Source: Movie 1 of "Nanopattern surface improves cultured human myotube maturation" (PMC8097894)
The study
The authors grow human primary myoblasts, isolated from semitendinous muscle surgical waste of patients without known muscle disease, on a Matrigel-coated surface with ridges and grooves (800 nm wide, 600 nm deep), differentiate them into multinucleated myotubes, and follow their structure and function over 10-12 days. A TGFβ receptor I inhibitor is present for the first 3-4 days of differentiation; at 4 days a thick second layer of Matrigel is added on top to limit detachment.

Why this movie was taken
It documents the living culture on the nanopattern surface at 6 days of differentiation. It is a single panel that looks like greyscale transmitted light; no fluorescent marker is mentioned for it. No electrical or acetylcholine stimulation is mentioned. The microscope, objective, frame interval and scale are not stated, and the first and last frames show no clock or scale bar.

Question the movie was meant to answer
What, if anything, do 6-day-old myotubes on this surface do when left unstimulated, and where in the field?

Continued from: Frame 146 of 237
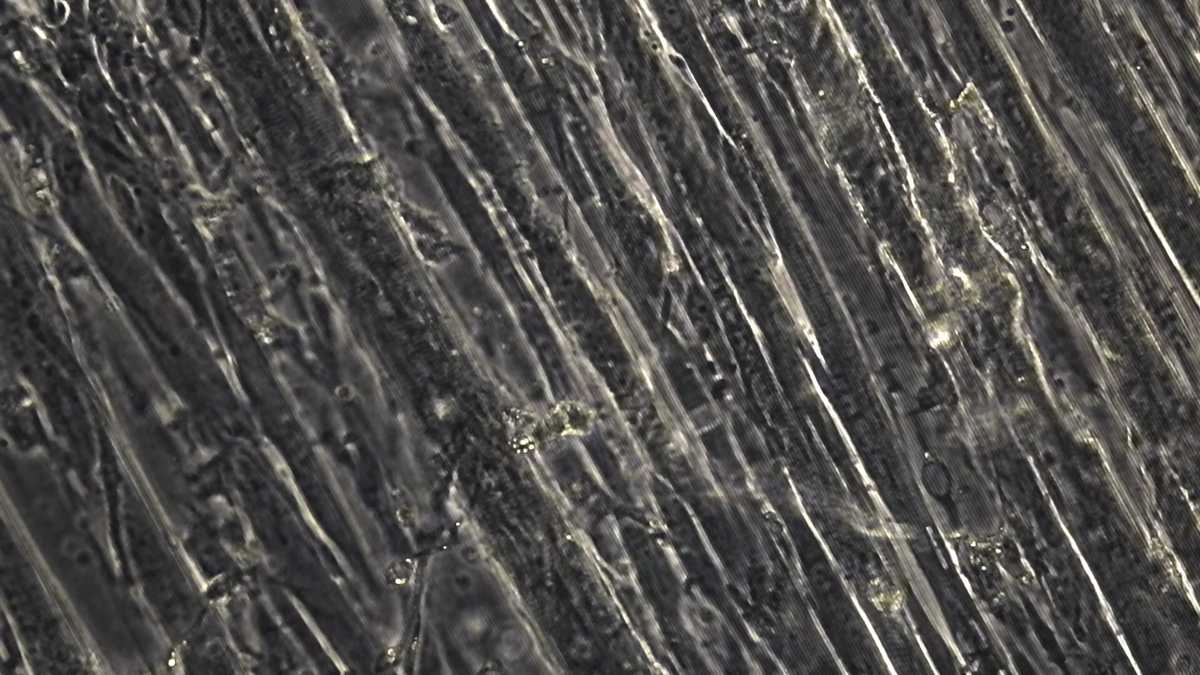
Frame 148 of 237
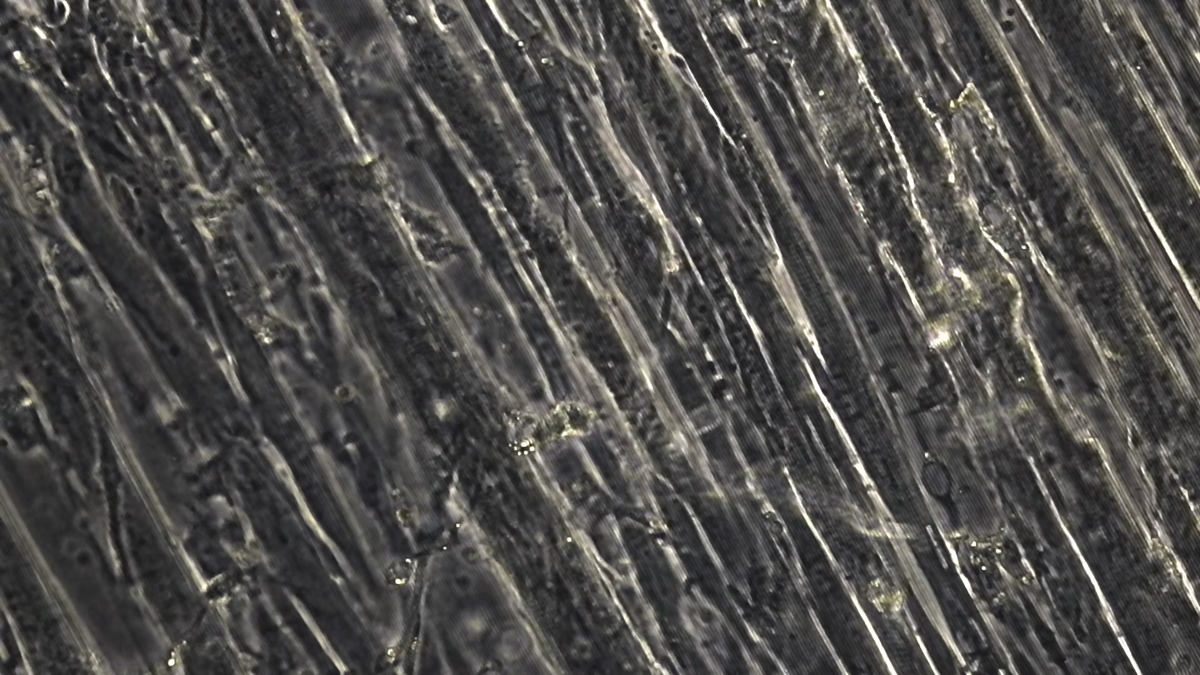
The myotubes begin their fifth contraction in this single step. At frame 147 they are still at rest; at frame 148 the broad granular tube and the tube beyond the oval body have started along their axes, and the thin tubes in the middle and the outer tubes are starting the opposite way. The displacements are still only about a third of their usual peak.

Several tubes across the array leave rest within the same step, so whatever triggers them spreads across the field faster than one frame. Action potentials in a coupled or fused network could do this, whereas a slow diffusing signal or gradual retraction would not. The frame interval is unknown, so no conduction speed can be given.

The lower part of the broad tube tends to lead the other tubes slightly, which could mark the side from which excitation arrives, but stiffer anchorage at that end would look the same. Timing fits the earlier rhythm, with this onset about 35 to 36 frames after the last.

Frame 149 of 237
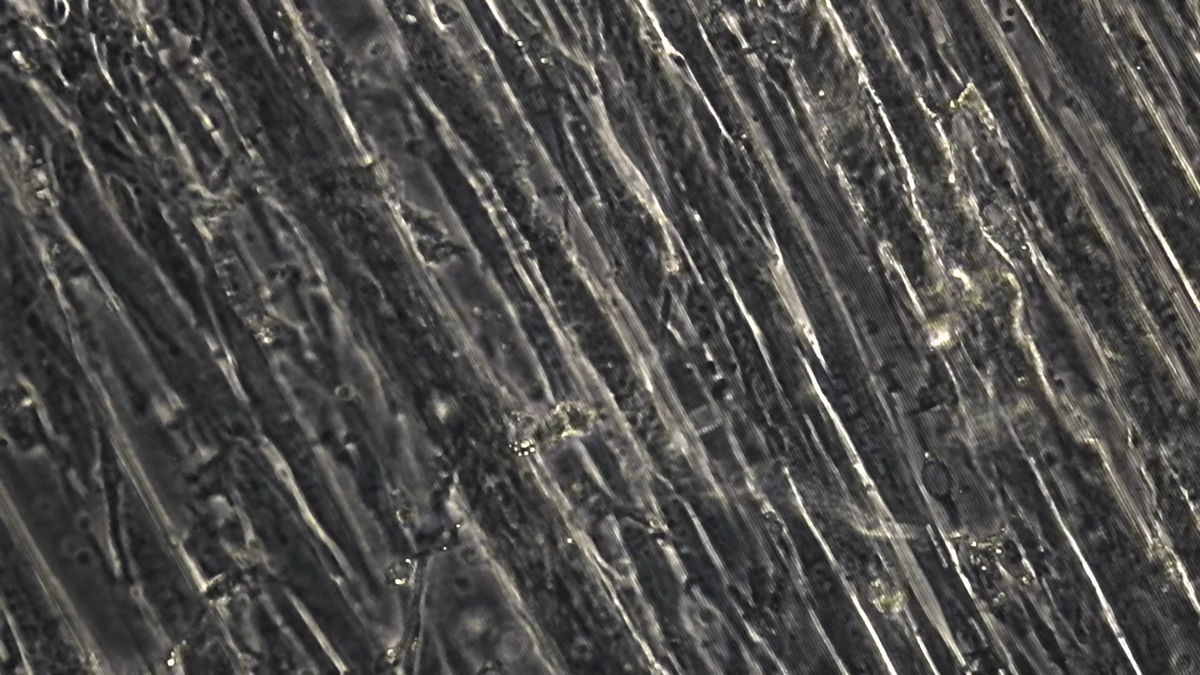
The myotubes continue to shorten. From frame 148 to frame 149 the broad granular tube, the thin tubes in the middle, the outer tubes and the tube beyond the oval body roughly double their displacement or more, each in its own direction. This is the steepest part of the contraction, with force rising in all the active tubes at once, so neither a plateau nor relaxation has been reached.

Myosin cross-bridges are probably still being recruited as cytosolic calcium rises. Image sharpness also changes in this step, but sharpness alone would not carry adjacent tubes in opposite directions along their axes.

The spindle-shaped tube and bright clump move much less than the thin tubes beside them. They may be inactive and only lightly tugged, or held firmly enough to contract without shortening.

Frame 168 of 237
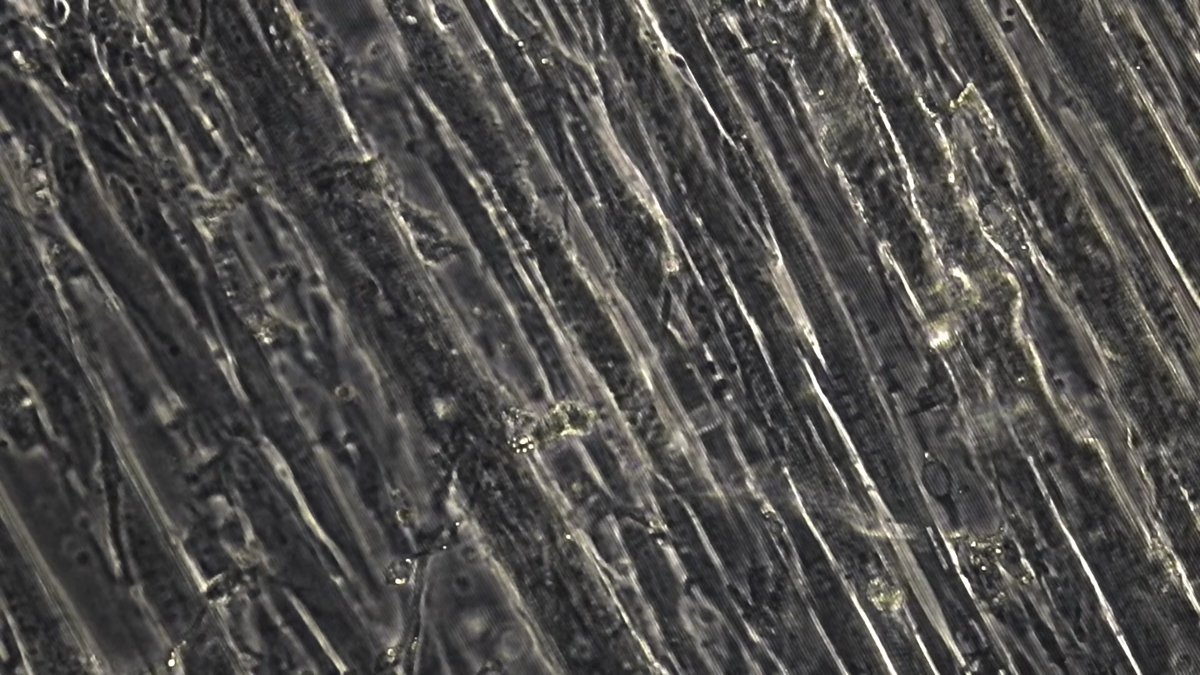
The myotubes reach peak shortening and then relax from their fifth contraction. Displacement is greatest at about frames 151 to 157. The broad granular tube is halfway back by frames 155 to 159 and again swings past its resting place, while the thin tubes, outer tubes and tube beyond the oval body are halfway back at about frames 162 to 164. By frame 168 all are close to rest, with a small remainder still settling.

The rise took about five frames in the broad tube and the return of the network about twenty, so the tubes are mechanically displaced for more than half of each cycle. Slow calcium reuptake, slow myosin detachment and viscous drag from the thick Matrigel overlay could all lengthen relaxation, and the movie cannot separate them.

Contraction has the same directions and nearly the same size as before, so there is no sign of fatigue or of tubes losing their hold on the surface.

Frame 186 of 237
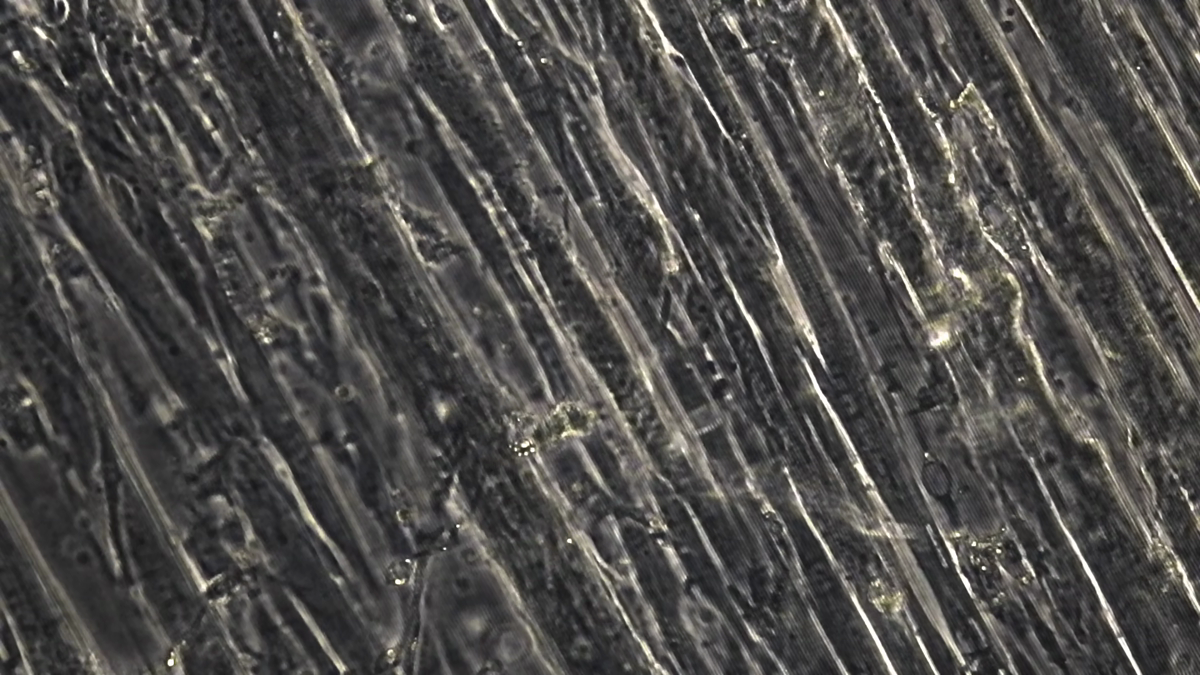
The myotubes contract together for the sixth time. They rest until about frame 183, then over the last three frames the broad granular tube and the tube beyond the oval body slide one way while the thin tubes in the middle and the outer tubes slide the other. At frame 186 shortening is well under way but has not peaked.

The interval since the previous onset is about 37 frames, a little longer than the 34 to 36 seen before. A rhythm that slows gradually points to a pacemaker inside the tissue, whose pause depends on membrane currents, store refilling or conditions such as temperature on the stage. A hidden electrical stimulator would be expected to keep a fixed interval, although dropped frames could also alter the count.

Tubes across the field slow together, which supports one shared trigger. The crooked tube shifts slightly with each contraction and the bright clump even less, both probably passively.

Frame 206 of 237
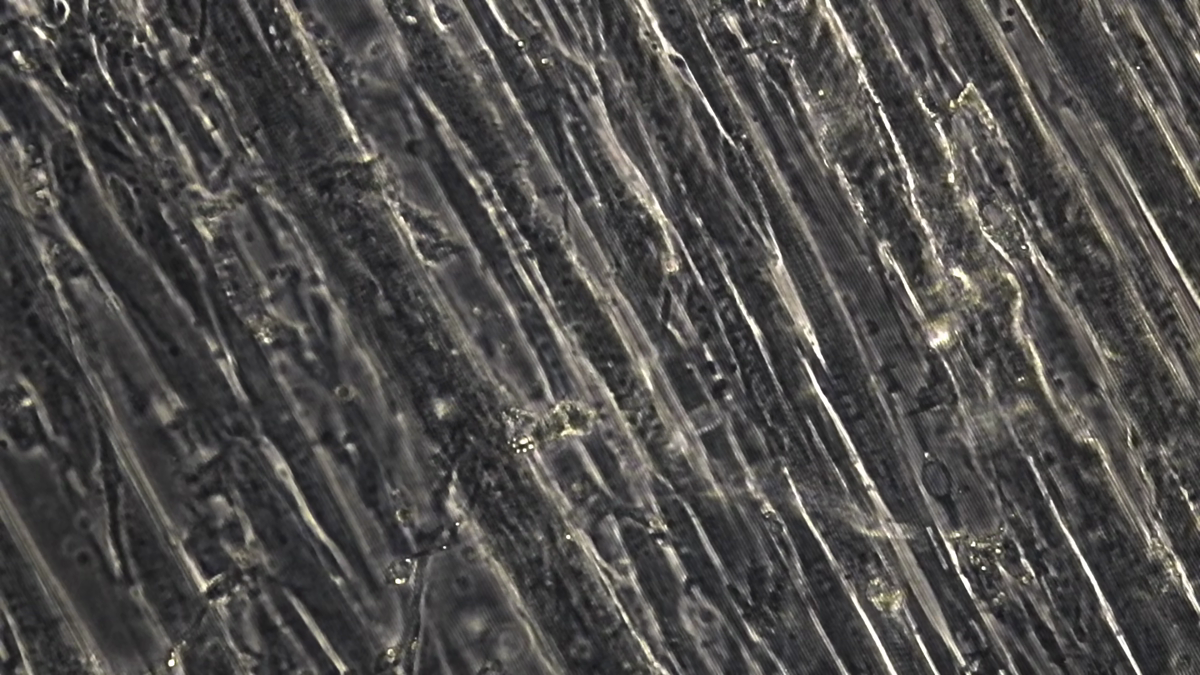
The myotubes peak and relax from their sixth contraction. Shortening is greatest at about frames 188 to 193. The broad granular tube returns first, with its usual swing past rest, and the thin tubes, outer tubes and tube beyond the oval body are halfway back by about frames 198 to 200. By frame 206 nearly all displacement has gone.

The resting positions match earlier rests to within a small fraction of the movement, so repeated contraction is not visibly loosening the tubes from their adhesions or the overlay. That is the result expected if the second Matrigel layer shares the load, but without an uncovered control the movie cannot show that the overlay is responsible.

Calcium has probably been returned to the sarcoplasmic reticulum, and the tubes are entering the pause before the next firing. With a cycle of 37 frames or slightly more, that would fall around frames 222 to 224.

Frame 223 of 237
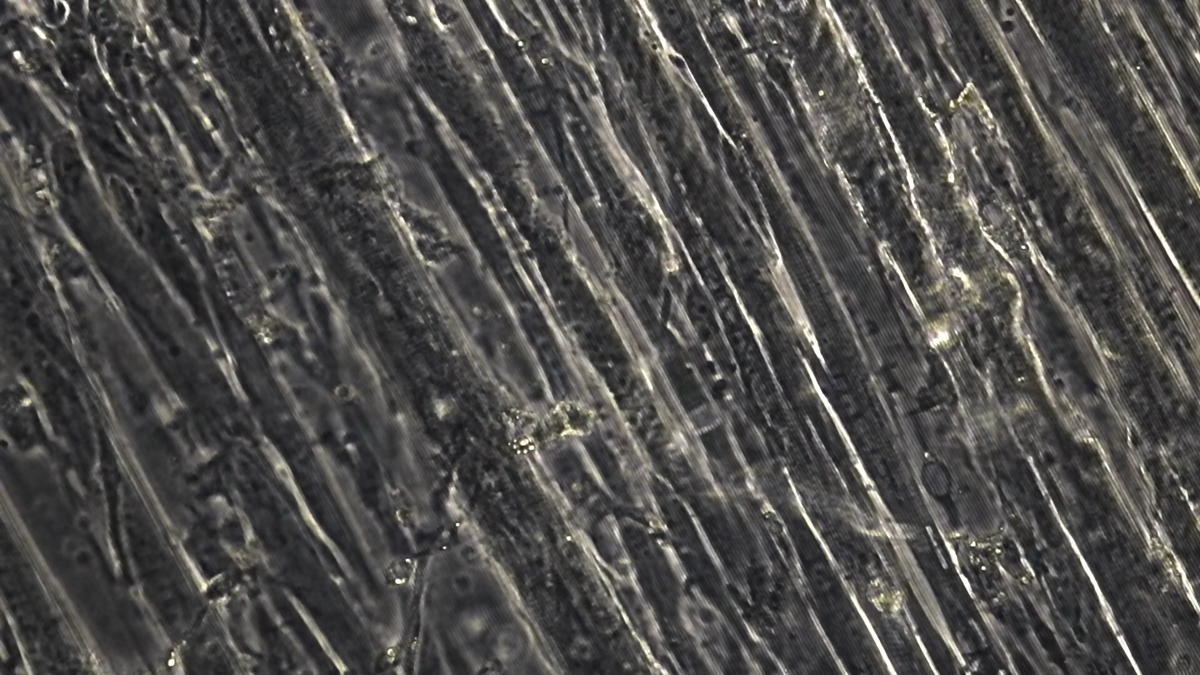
The myotubes rest through this interval. The broad granular tube, the thin tubes in the middle and the outer tubes finish settling and then hold their positions, with only a hint at frame 223 that the lower part of the broad tube is beginning to move. No clear contraction has occurred yet.

This pause is already longer than any earlier one, so the gradual slowing of the rhythm continues. A pacemaker that reaches threshold by slow depolarisation or store refilling need not keep exact time, and small changes in temperature, medium or calcium loading could lengthen its pause. Fatigue is a weaker explanation, because the size of the contractions has not fallen.

The tubes rest together just as they contract together, which again points to a shared trigger. Stillness here does not exclude small calcium events that stay below the level needed to move the tubes.

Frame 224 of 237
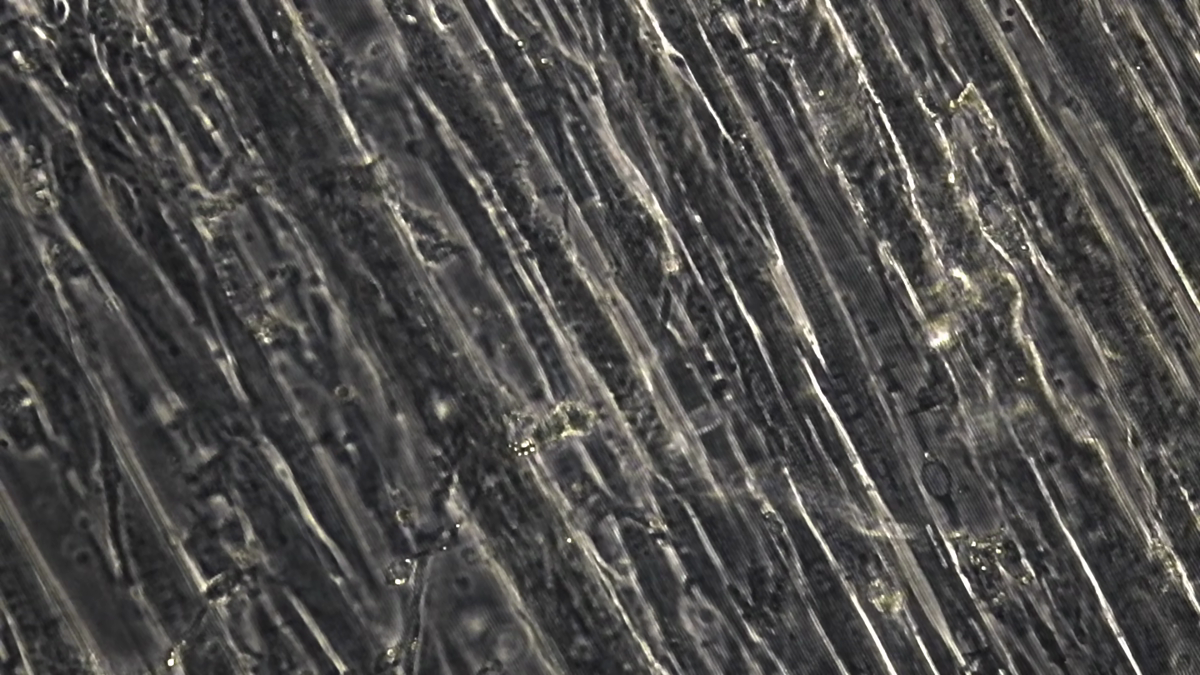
The myotubes start their seventh contraction in this single step. The broad granular tube and the tube beyond the oval body slide along their axes, and the thin tubes in the middle and the outer tubes slide the opposite way. Each has reached roughly a third to a half of its usual displacement by frame 224. The pull is thus directed along the fibre axis, as expected from sarcomeres lined up with the tubes.

The interval since the sixth onset is about 39 frames, the longest so far, yet all the active tubes fire together. The trigger has probably slowed, while its spread through the network remains quick. Electrical coupling or a partly fused, branched network would give this behaviour; calcium or voltage imaging would be needed to see the spread itself.

The crooked tube moves slightly and the bright clump very little, probably as passive neighbours.

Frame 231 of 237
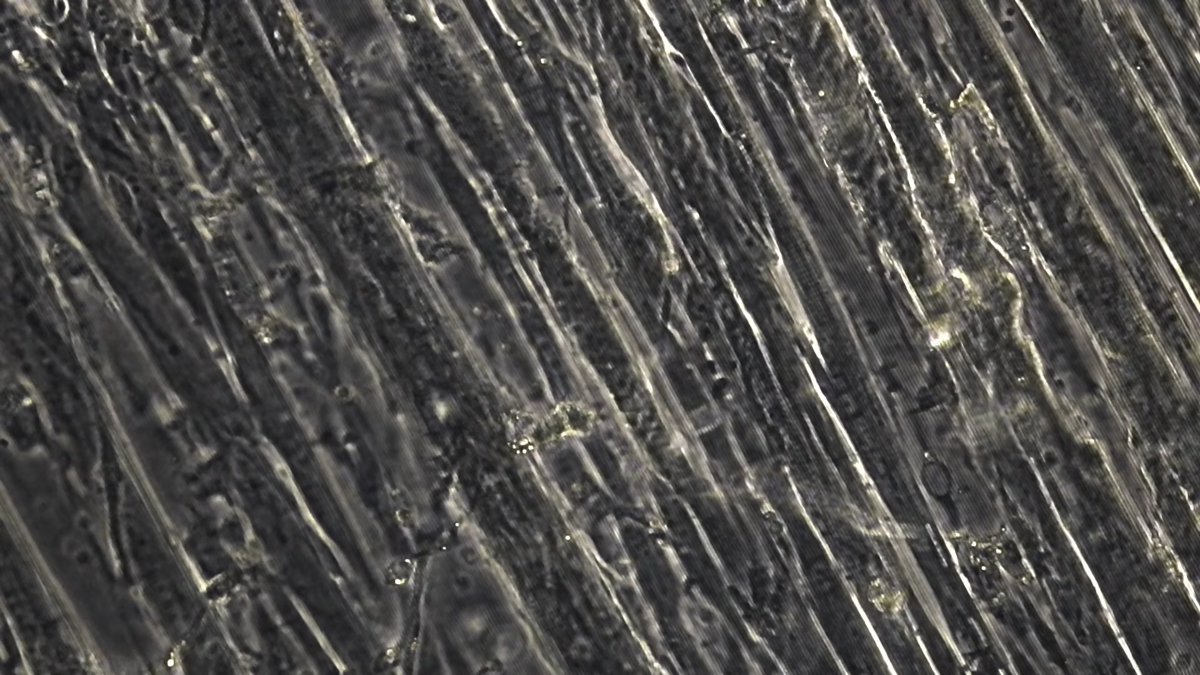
The myotubes are still contracted. They pass through peak shortening during this interval, and at frame 231 the thin tubes in the middle, the outer tubes and the tube beyond the oval body are at or close to their greatest displacement. Only the broad granular tube has begun to relax: its lower half is more than halfway back, while its upper part is still well displaced.

The two parts of the broad tube are therefore not moving as one rigid rod. Its lower half also starts slightly earlier, so contraction may begin and end first there, or that end may be anchored differently. Local differences in sarcomere assembly or calcium handling along one long multinucleated cell could produce this.

The size of this contraction is at least equal to the earlier ones, so the longer pause before it has not come with loss of force, as far as displacement can show. Calcium reuptake is probably only beginning in the network as a whole.

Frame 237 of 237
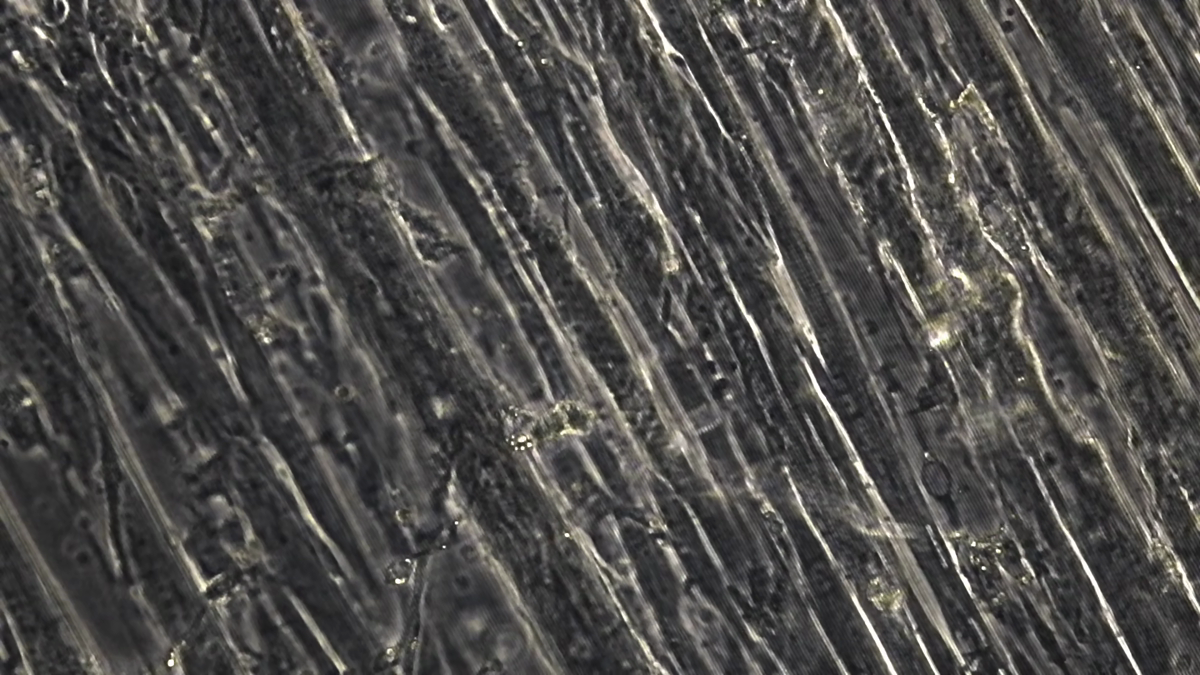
The movie ends while the myotubes are still relaxing from their seventh contraction. At frame 237 the upper part of the broad granular tube is almost back, its lower half has swung past rest, and the thin tubes in the middle are about halfway home. The outer tubes and the tube beyond the oval body still hold much of their displacement. Full recovery is not seen this time, though six earlier recoveries make it likely.

Taken together, unstimulated day 6 tubes contract rhythmically and in near synchrony across the field, each along its own axis and in its own direction. They shorten quickly, relax slowly, and return to nearly the same places without visible detachment. The rhythm slows from about 34 to 39 frames between onsets, while the size of the movement is maintained.

The tubes probably release and recover calcium on their own, with excitation shared through coupling or fusion. The movie does not report calcium, voltage or force, and a lack of movement in some tubes does not prove that they are silent.

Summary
Human myoblasts have fused into long myotubes lying along one axis, probably guided by the grooves. These unstimulated tubes contract together seven times, with onsets near frames 9, 44, 78, 113, 149, 185 and 224. In each contraction the broad granular tube slides along its axis one way, thin tubes in the middle slide the other way, and other tubes across the array move with them; about a third of the field is visibly displaced. The largest movement is about one and a half spacings of the fine lines in the gaps, or roughly 2 µm if those are ridges repeating every 1.6 µm. Shortening takes about 5 to 10 frames and relaxation is slower. Resting positions recur almost exactly and no tube detaches. Faint cross-bands at rest suggest aligned sarcomeres. Calcium release, reuptake and membrane depolarisation are inferred, since nothing here reports them.

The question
Answered. Day 6 myotubes contract spontaneously and rhythmically, across most of the field and in near synchrony, starting within about one frame of each other. The clearest evidence is the rest at frames 42, 111 and 146 against the contracted state at 49, 118 and 153, with opposite directions in neighbouring tubes. This rules out a shift of the dish, focus or compression as the main cause. The spindle-shaped tube, crooked tube, oval body and bright clump move little and may be passive or nearly isometric. The interval is 34 to 39 frames; without a frame interval it cannot become a rate. That no stimulus was applied rests on the background, although a gradually changing interval fits an internal pacemaker.

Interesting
1. Many tubes fire nearly together although mature fibres are electrically separate. They may be coupled or partly fused into a branched network. In rat myotube cultures, synchronous action potentials were attributed to incomplete fusion (PMC5095645), and TGFβ inhibition promotes fusion and branching between myotubes (PMC7854756). Confidence is high for synchrony, moderate for the cause. Fast calcium imaging, dye transfer, gap-junction block and cultures without the inhibitor would test it.

2. The interval between contractions lengthens from about 34 to 39 frames while their size is maintained. The pacemaker may slow as temperature, medium or calcium loading changes on the stage. Confidence is moderate for the slowing, low for the cause. Longer recordings at controlled temperature, with sodium-channel or ryanodine-receptor block, would separate membrane and store mechanisms. Human myotubes without nerve usually do not contract spontaneously (PMC7909653), so the rhythm itself suggests advanced maturation.

3. The broad granular tube relaxes first and swings past its resting place while its neighbours are still shortened. It may clear calcium faster, or be pulled back by longer-lasting contraction elsewhere. Confidence is high for the reversal, low for the cause. Imaging calcium and motion together along whole tubes, including their anchored ends, would show which part is active.

